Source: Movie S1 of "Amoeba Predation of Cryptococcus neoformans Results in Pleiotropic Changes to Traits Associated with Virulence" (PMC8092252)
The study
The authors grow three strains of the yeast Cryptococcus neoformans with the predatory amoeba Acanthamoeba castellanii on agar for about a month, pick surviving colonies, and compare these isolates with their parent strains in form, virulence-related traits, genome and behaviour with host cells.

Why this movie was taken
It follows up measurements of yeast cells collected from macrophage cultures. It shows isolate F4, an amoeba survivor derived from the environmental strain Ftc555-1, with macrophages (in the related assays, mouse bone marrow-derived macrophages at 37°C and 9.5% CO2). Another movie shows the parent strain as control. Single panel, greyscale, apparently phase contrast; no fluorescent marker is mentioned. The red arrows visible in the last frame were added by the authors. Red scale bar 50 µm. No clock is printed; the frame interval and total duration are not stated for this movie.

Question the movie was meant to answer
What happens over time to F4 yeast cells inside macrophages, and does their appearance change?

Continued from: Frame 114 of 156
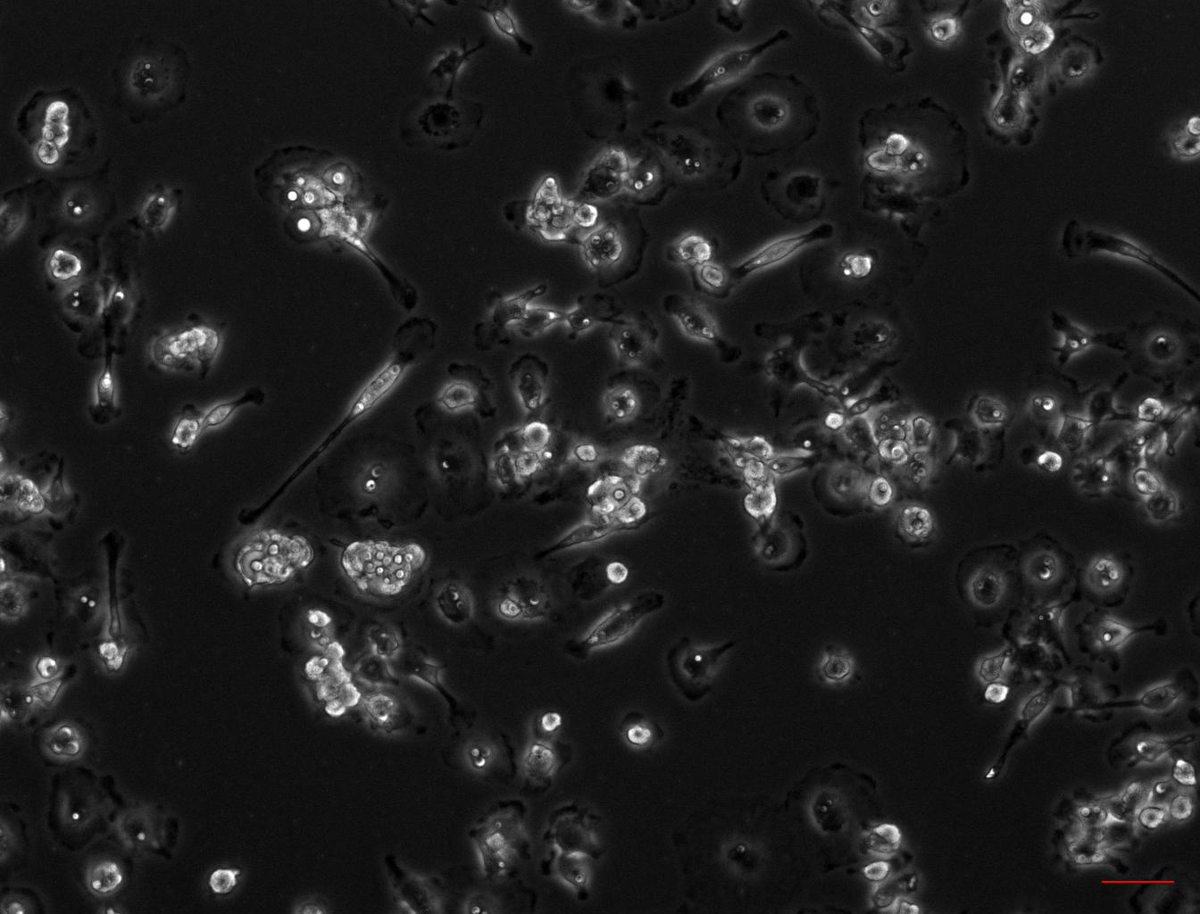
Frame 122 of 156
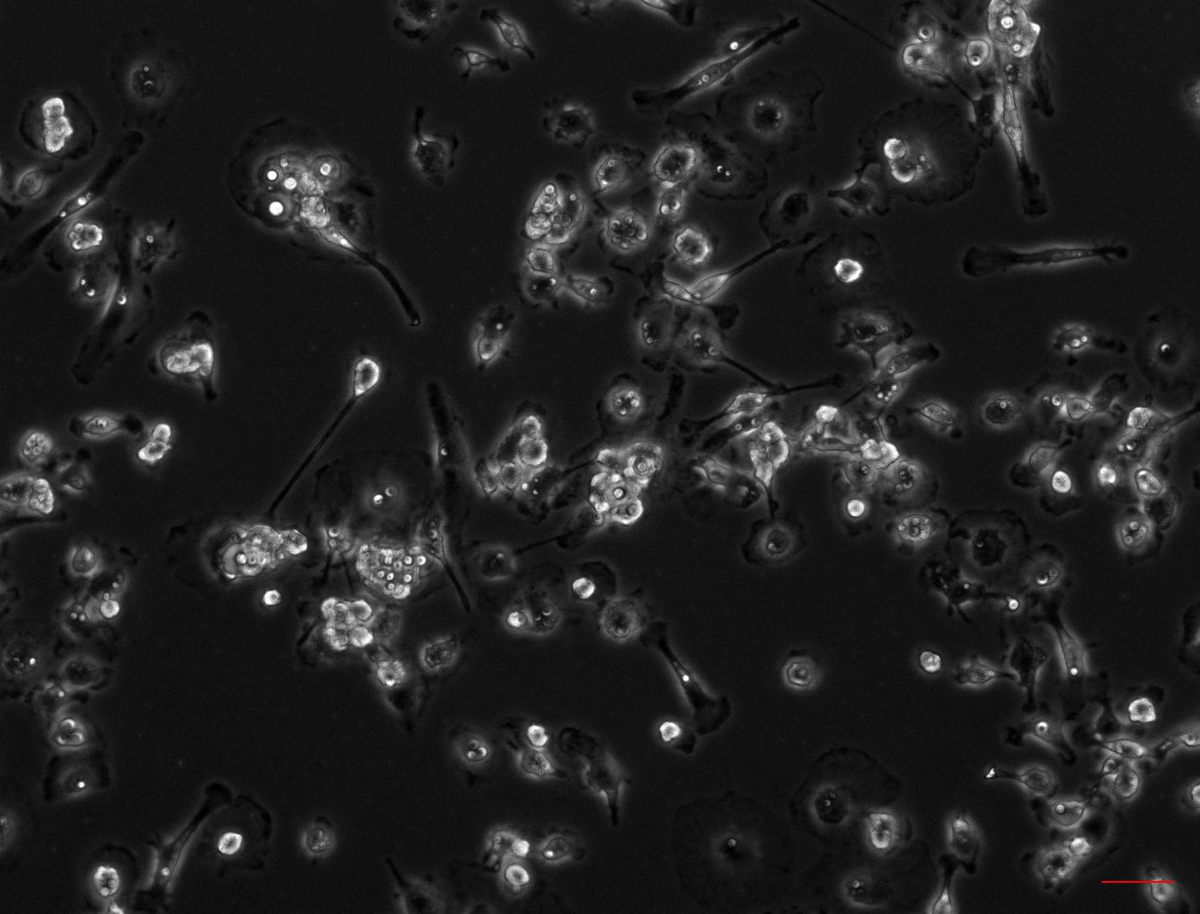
The macrophages show what happens when a stretched cell loses its front instead of its rear. The long-tailed spindle near the disc-like host thins its leading end and touches the upper cluster's process for several frames. That contact then breaks quickly, and the cell body springs back into a small bright drop, still anchored by its tail. Actomyosin tension probably overcame the weaker front adhesion. Beside it, a thin, flat macrophage narrows more gradually into a long spindle, keeping its single bright body.

The upper cluster stays spread throughout, so its contents can be followed without a change in flattening. The largest core keeps its dark surround and measures 8–9 µm, with only a slight increase. That makes a lasting object, such as a large yeast in a capsule or phagosome, more plausible than a passing focus effect. The far host's ringed body moves back into view with a core of about 8 µm, against about 7 some 30 frames ago, and the central ring's core is now near 6 µm: slow growth in three separate places.

The packed host retains many similar-sized bodies as a spindle-shaped neighbour presses against it. Definite budding, lysis or expulsion is still not evident.

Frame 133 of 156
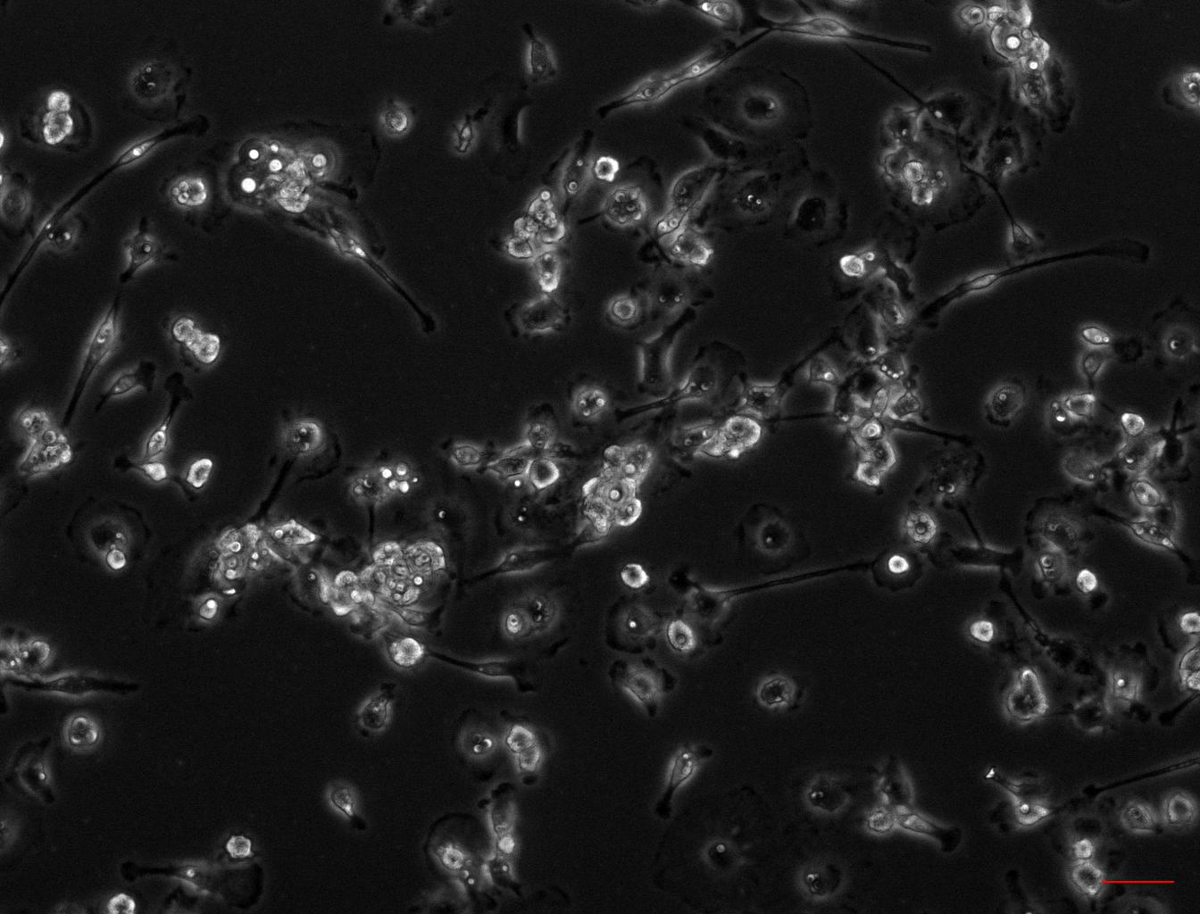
The macrophages are gathering again around the most heavily loaded hosts, so the gap between those two masses was temporary. The right mass presses together with the lobed host below it and the left mass extends toward them, leaving a bridge of touching cells; I cannot tell adhesion from fusion or cargo exchange.

The recoiled drop moves back toward its anchored tail, shortening it from roughly 110 to 55 µm, then flattens: retraction followed by re-spreading, not death. Elsewhere, a host crawls off a bright rounded neighbour and quickly draws out a thread over 100 µm long.

Above the packed mass, the disc-like host ends its long flat phase. A spindle carrying two bodies creeps onto it, and between two frames both contract into one compact, tethered group that then shows four or five small bright bodies on one side and more beside the tether. Two hosts' combined cargo explains much of this; hidden yeast or budding could supply the rest.

The upper cluster's largest core keeps its dark surround and widens slightly, to over 9 µm, and the central ring's core is near 6 µm. Lasting structures that slowly enlarge fit growing yeast better than vacuoles.

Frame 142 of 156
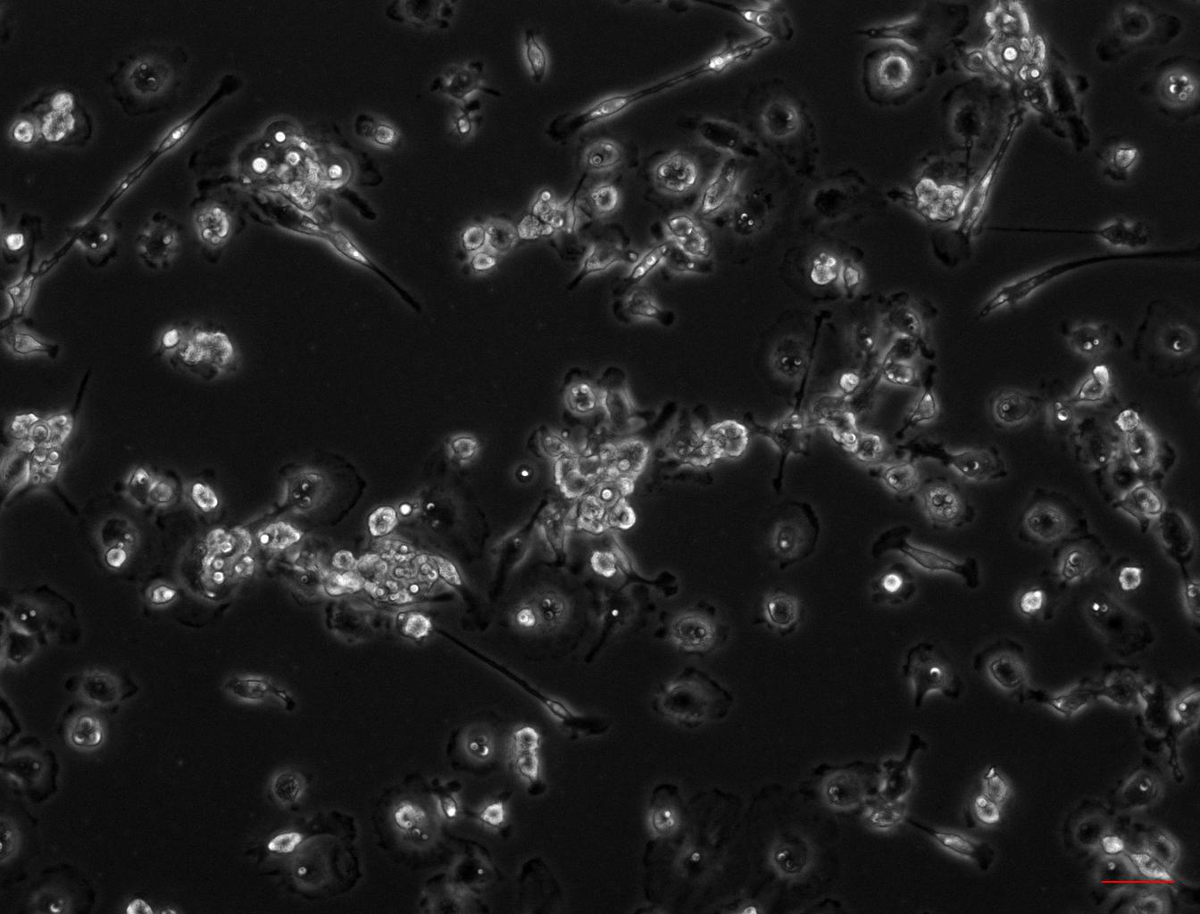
A macrophage parts from one of its bright round bodies, the clearest release in this movie. As the tethered host formed from the disc-like cell and its spindle neighbour rounds up and is drawn down onto the packed mass, a body about 5–6 µm across bulges at its edge, stays joined to it for two or three frames, then remains behind with a clear gap. The host is intact and still moving, so lysis is unlikely. In other work Cryptococcus leaves macrophages by non-lytic expulsion, or passes directly to a neighbour (PMC9302974). A thin host lies right beside this body, so hand-over is as likely as expulsion; a surface yeast simply left behind is also possible.

Beside the central cluster another small dark-ringed body, core about 4 µm, stays put while the lobed host next to it withdraws and joins the cluster. It was already at the group's edge and I saw no expulsion there.

The packed mass flattens, displaying many round profiles again. Below it, a departing host stretches a tail beyond 100 µm, while the earlier long thread recoils.

The upper cluster's largest core reaches almost 10 µm and the central ring's core is 6 µm or slightly more, so both still widen slowly.

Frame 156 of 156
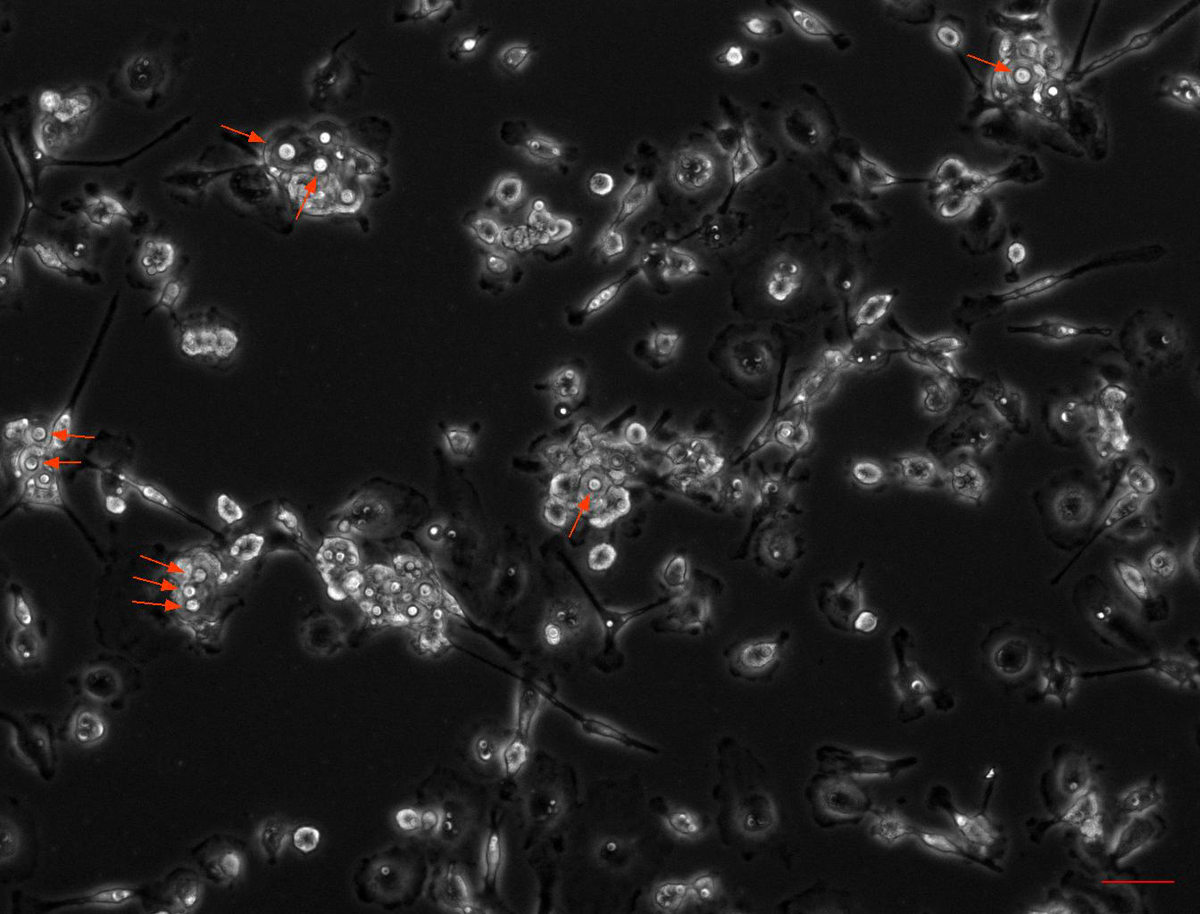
The loaded macrophages end the movie still active and holding large round bodies, and these have grown: some F4 yeast very probably enlarge inside hosts. The authors' arrows single out bodies in five clusters. The upper cluster's largest core is now about 10.5 µm and its surround remains wide. The central ring's core widens from a little over 6 to about 7.5 µm in this interval alone, and the far host's core reaches about 9 µm; the arrowed cores in the left packed mass are 7–8 µm. Core and surround hold together while hosts reshape around them, which favours yeast over vacuoles. The surround could be capsule or phagosome space, edged by phase halo. In other work, lipid extracts of amoebae and macrophage extracts both trigger capsule enlargement in Cryptococcus (PMC3102711).

The two packed masses separate again while the right one stays flat and full of round bodies, some also ringed by dark surrounds, consistent with growth and replication but not proving replication.

The body parted from its host stays outside it, beside a thin neighbour, now with a clear dark ring. The small dark-ringed body near the central cluster is carried along as the cluster spreads and emerges above it, probably the same yeast. I see no definite budding or lysis.

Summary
Macrophages carry the presumed F4 yeast as cargo while cycling between crawling, rounding and re-spreading, probably through actin-driven protrusion and actomyosin contraction. No frame interval is given, so times are frame numbers. At frame 1 most hosts hold a few refractile bodies of 4–5 µm. Bodies line up when a host narrows, which supports an internal position. Loaded hosts gather into clusters (frames 42–53, 73–77, 122–142), so yeast number per cluster partly reflects hosts joining and flattening. From about frame 52 one body in a far host sits in a wide ring, and its core grows from 5.3 to about 9 µm by the end. The central cluster's ringed body grows from about 4 to 7.5 µm (frames 82–155), and the upper cluster's largest from 8.3 to 10.5 µm (frames 110–155). At frames 136–143 an intact host parts from one bright body beside a thin neighbour. I saw no definite budding or lysis, and many macrophages are still motile at the end.

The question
The movie answers it largely. F4 yeast persist inside active macrophages, and some enlarge gradually, each core followed over tens of frames, with a wide surround that is probably capsule or phagosome space. The authors' arrows at frame 156 mark such bodies in five clusters. Enlargement is not general: the near-stationary host's small bodies show no clear growth to the end. In the parent movie, isolated bodies have a median near 4 µm and nearly all stay at or below about 5 µm through frame 180, and I saw none with a large core in a wide surround. This supports a difference between F4 and its parent, though it is one field per strain with unknown frame intervals. Phase contrast cannot separate capsule from phagosome space, and replication is unproven.

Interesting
1. The large bodies lie mainly in crowded clusters, while the disc-like host's two bodies stayed similar over frames 79–126. Crowding, host state or yeast variation could favour enlargement. High confidence in growth of the tracked cores, moderate in the pattern, low in the cause, because clusters hold more yeast to notice. Test by tracking labelled yeast in 3D at controlled infection loads, staining wall, capsule and DNA.

2. The wide surround comes before most core growth: the far host's ring is already about 20 µm when its core is about 5 µm (frames 52–60), and the central core starts at about 4 µm. Capsule or phagosome expansion may precede cell-body growth. Moderate confidence in the order, low in what the surround is. Test with capsule antibody and a phagosome membrane marker during time-lapse.

3. Loaded macrophages repeatedly join and separate, and one leaves a bright body beside a neighbour (frames 136–143). This could be non-lytic expulsion, transfer between hosts (both known in other work, PMC9302974) or release of a surface yeast. High confidence in the separation, low in the mechanism. Test with two-colour host membranes and labelled yeast, using uninfected and bead-loaded controls.

